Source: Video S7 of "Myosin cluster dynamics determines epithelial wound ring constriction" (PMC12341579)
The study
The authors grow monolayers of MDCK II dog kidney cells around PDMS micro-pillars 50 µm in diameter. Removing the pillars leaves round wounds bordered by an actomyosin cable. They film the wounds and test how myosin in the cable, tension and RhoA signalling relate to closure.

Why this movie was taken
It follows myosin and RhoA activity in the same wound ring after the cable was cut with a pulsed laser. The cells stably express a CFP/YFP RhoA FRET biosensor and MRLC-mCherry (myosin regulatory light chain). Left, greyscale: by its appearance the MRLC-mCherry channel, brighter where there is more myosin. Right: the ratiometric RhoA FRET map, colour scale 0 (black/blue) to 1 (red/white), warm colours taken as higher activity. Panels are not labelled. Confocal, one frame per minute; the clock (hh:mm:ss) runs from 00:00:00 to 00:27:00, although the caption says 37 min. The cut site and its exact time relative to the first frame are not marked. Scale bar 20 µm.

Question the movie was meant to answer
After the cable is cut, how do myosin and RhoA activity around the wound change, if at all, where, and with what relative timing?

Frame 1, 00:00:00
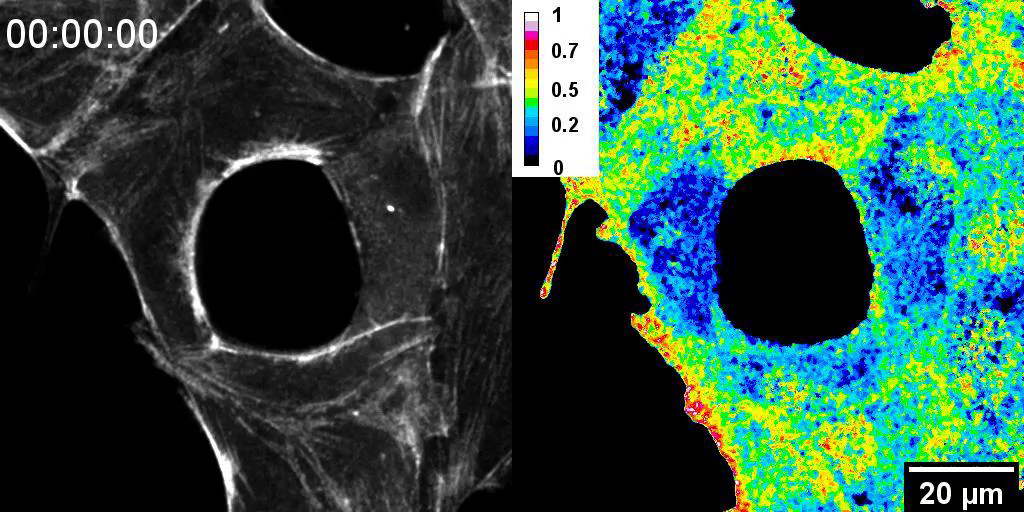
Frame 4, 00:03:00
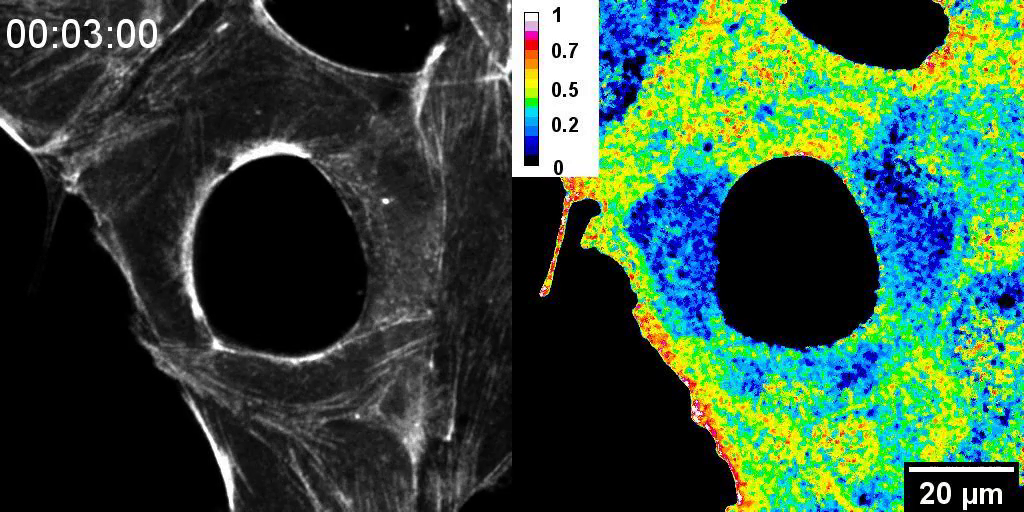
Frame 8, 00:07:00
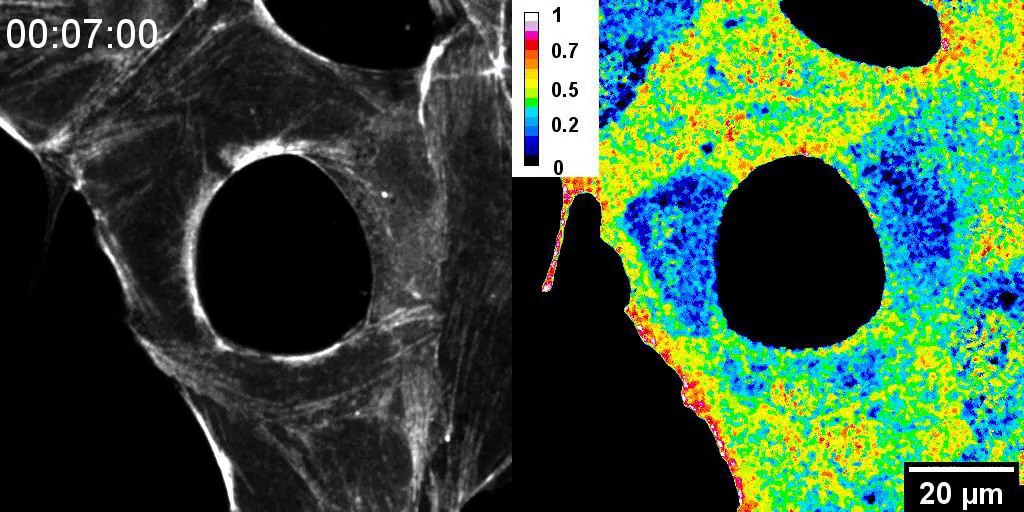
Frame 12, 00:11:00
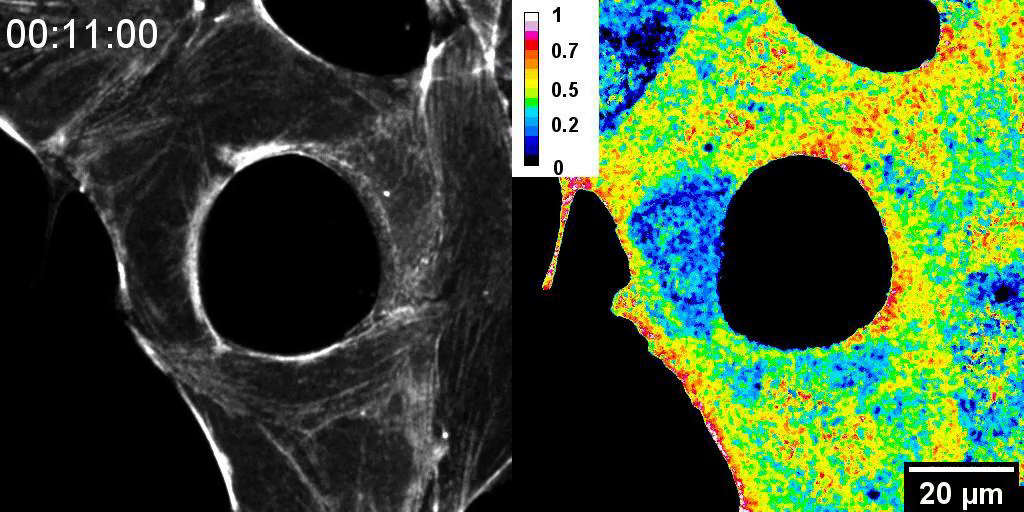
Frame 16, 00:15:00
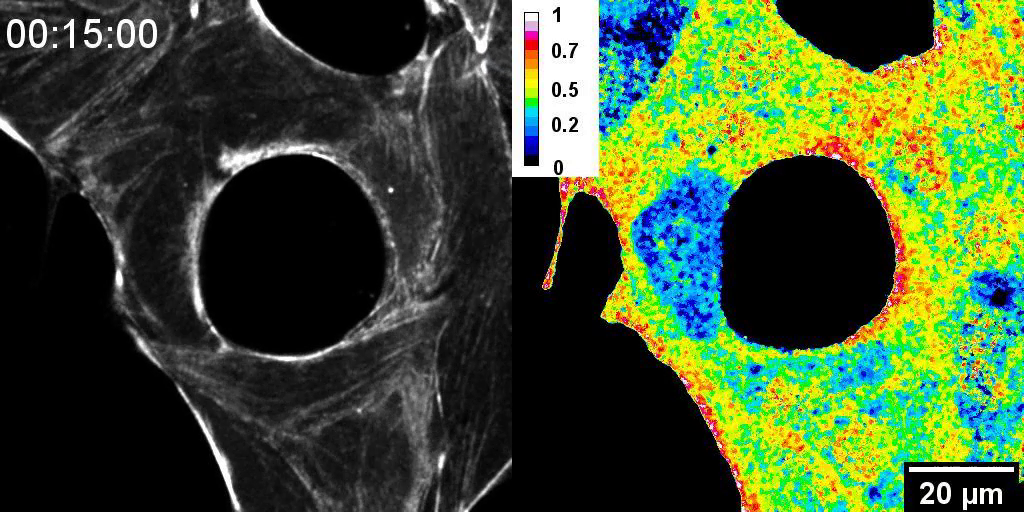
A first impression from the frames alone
The weak margin sweeps toward a nearly stationary granule, so the front of the cell may be compressed radially rather than stretched. Seen: a compact bright granule starts several micrometres behind the wound edge and keeps nearly the same position while the margin retracts about 5 µm and closes on it. The new MRLC strand is also nearly stationary. Inference: the cell front withdraws or shortens onto a fixed interior, so the opening is not a whole-cell displacement. The strip near the wound shortens radially, although the edge may lengthen along the rim. This weakens simple radial stretch as the trigger of the RhoA rise. Crowding of cortex, edge lengthening or loss of tension become better candidates. The granule could be debris stuck to the substrate, in which case it says nothing about the cytoplasm.

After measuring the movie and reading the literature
Wound edge draws back to an inner myosin strand
In the one cell that could be measured in one movie filmed after a wound's contractile cable was cut, the edge drew back about 5 µm toward a myosin strand already visible inside the cell and stopped just in front of it, while RhoA activity rose throughout that cell about halfway through; what caused either is untested.

This rests on one cell in one movie. Two other ablation movies show no comparable slow retraction, though they are short and carry no RhoA signal. There is no pre-cut frame, uncut control, membrane marker or z-stack, so cause cannot be tested.

The first reader saw the wound edge move toward a bright granule that stays put, and inferred that the cell front is compressed rather than stretched. The edge does draw back 5.1-5.3 µm, on a steady stage. The granule does not stay put: it moves 1.5 µm toward the wound, returns, and travels about 4 µm mostly along the rim. It is therefore not debris fixed to the substrate, but it is a poor fixed mark. The gap to the edge shrinks from 8.5 to about 5 µm and never closes.

Better marks support part of the claim. The junction behind the cell hardly moves at the row where it could be read. A myosin strand inside the cell holds its place from frame 6 while the edge comes up to it, stops just short, and the strand becomes part of the bright new rim. Earlier than that it may drift outward or may only be forming.

Is the front squeezed evenly? At 3-4.6 µm behind the edge, myosin texture moves outward at 0.02-0.03 px per frame while the edge moves 1.6-2.5; an artificially compressed image gives 0.65 there, and an eroded one about zero. Myosin in the vanishing strip does not concentrate at first. Several results go the other way. The outermost 1.5-3 µm does move outward early. The same matching reads -0.89 px per frame when the edge is still. Smoothed flow looked graded. Myosin rises deeper in the cell. I favour collapse of the outer few micrometres over an interior that does not follow, at about 50%.

RhoA activity dips, then rises across the whole cell at frames 8-11, with half-rise at 8.5-8.9 min and half-retraction at 8.2 min. Other cells drift less. Because the interior rises as well, local radial strain of either sign does not explain the pattern; a signal spreading from the edge, loss of tension, or an effect of the laser all remain open.

The paper reports RhoA before myosin and cable reformation; this geometry is not in the text, Figs 1 and 3, or supplement legends read. Fig. 2 and the supplement page images were not opened. The nearest paper opened describes fibroblast edges retracting as lamellar stress fibres condense (PMC4766498). What is left is a small, single-cell case of a known kind.

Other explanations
(1) Distributed radial compression of the front (first reader): about 25%. For: width falls 36%, outermost bin moves, graded optical flow, interior myosin rises. Against: near-zero flow at 3-4.6 µm against 0.65 px/frame in the control; strip mean MRLC flat until the strip is nearly gone.
(2) Out-of-plane change, the edge rounding or leaving the confocal section: about 20%. Single plane, not excluded. The reference cell stays at 26-29 grey levels, which argues only against a global focus change.
(3) Granule as debris fixed to the substrate: under 5%. It moves 4 µm while residues do not. A particle on the cell surface is still possible.
(4) Edge lengthening as trigger: rim length between fixed rows is 25.4 to 26.3 µm. This is not material strain, so the rival is not properly tested.
(5) FRET drift, or recovery after laser exposure: left cell 0.27 to 0.36, bottom 0.39 to 0.45, top 0.40 to 0.52, far right 0.37 to 0.48 over the movie, against 0.13 to 0.455 on this side. Drift alone is too small; laser recovery is untested without pre-cut frames.

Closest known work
Nearest opened besides the source: PMC4766498 (passages). Fibroblast edge retraction after drug washout shows lamellipodium loss, retraction fibres and condensation of the lamellar stress-fibre network, studied with RhoA sensors. Same: edge withdraws while inner actin condenses. Different: single fibroblasts, no cable, no cut. Source paper PMC12341579 (opened): RhoA before myosin, cable reforms. Left as new: only the geometry in one cell, edge halting at an inner strand that becomes the rim. Not opened, abstracts only: PMC5490010 (endothelial tunnels ringed by an actomyosin cable, dewetting model), PMC4309897 (gap-edge cables and traction). From memory only, not found: leading edges retracting to an actin arc. A lead that could remove the remaining novelty.

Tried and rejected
First granule tracker locked on wrong texture, replaced. An earlier run crashed. Nucleus threshold tracking unstable, 219-1342 px, not used. ILK trajectories not used for strain because the radius-9 window mixes in the moving edge; their graded field is nevertheless reported as contrary evidence. Rear-junction peaks at rows 240-260 jumped between 420 and 447 and are not used. Seven searches' worth of leads gave no match for a cut cable; the search covers open titles and abstracts only.

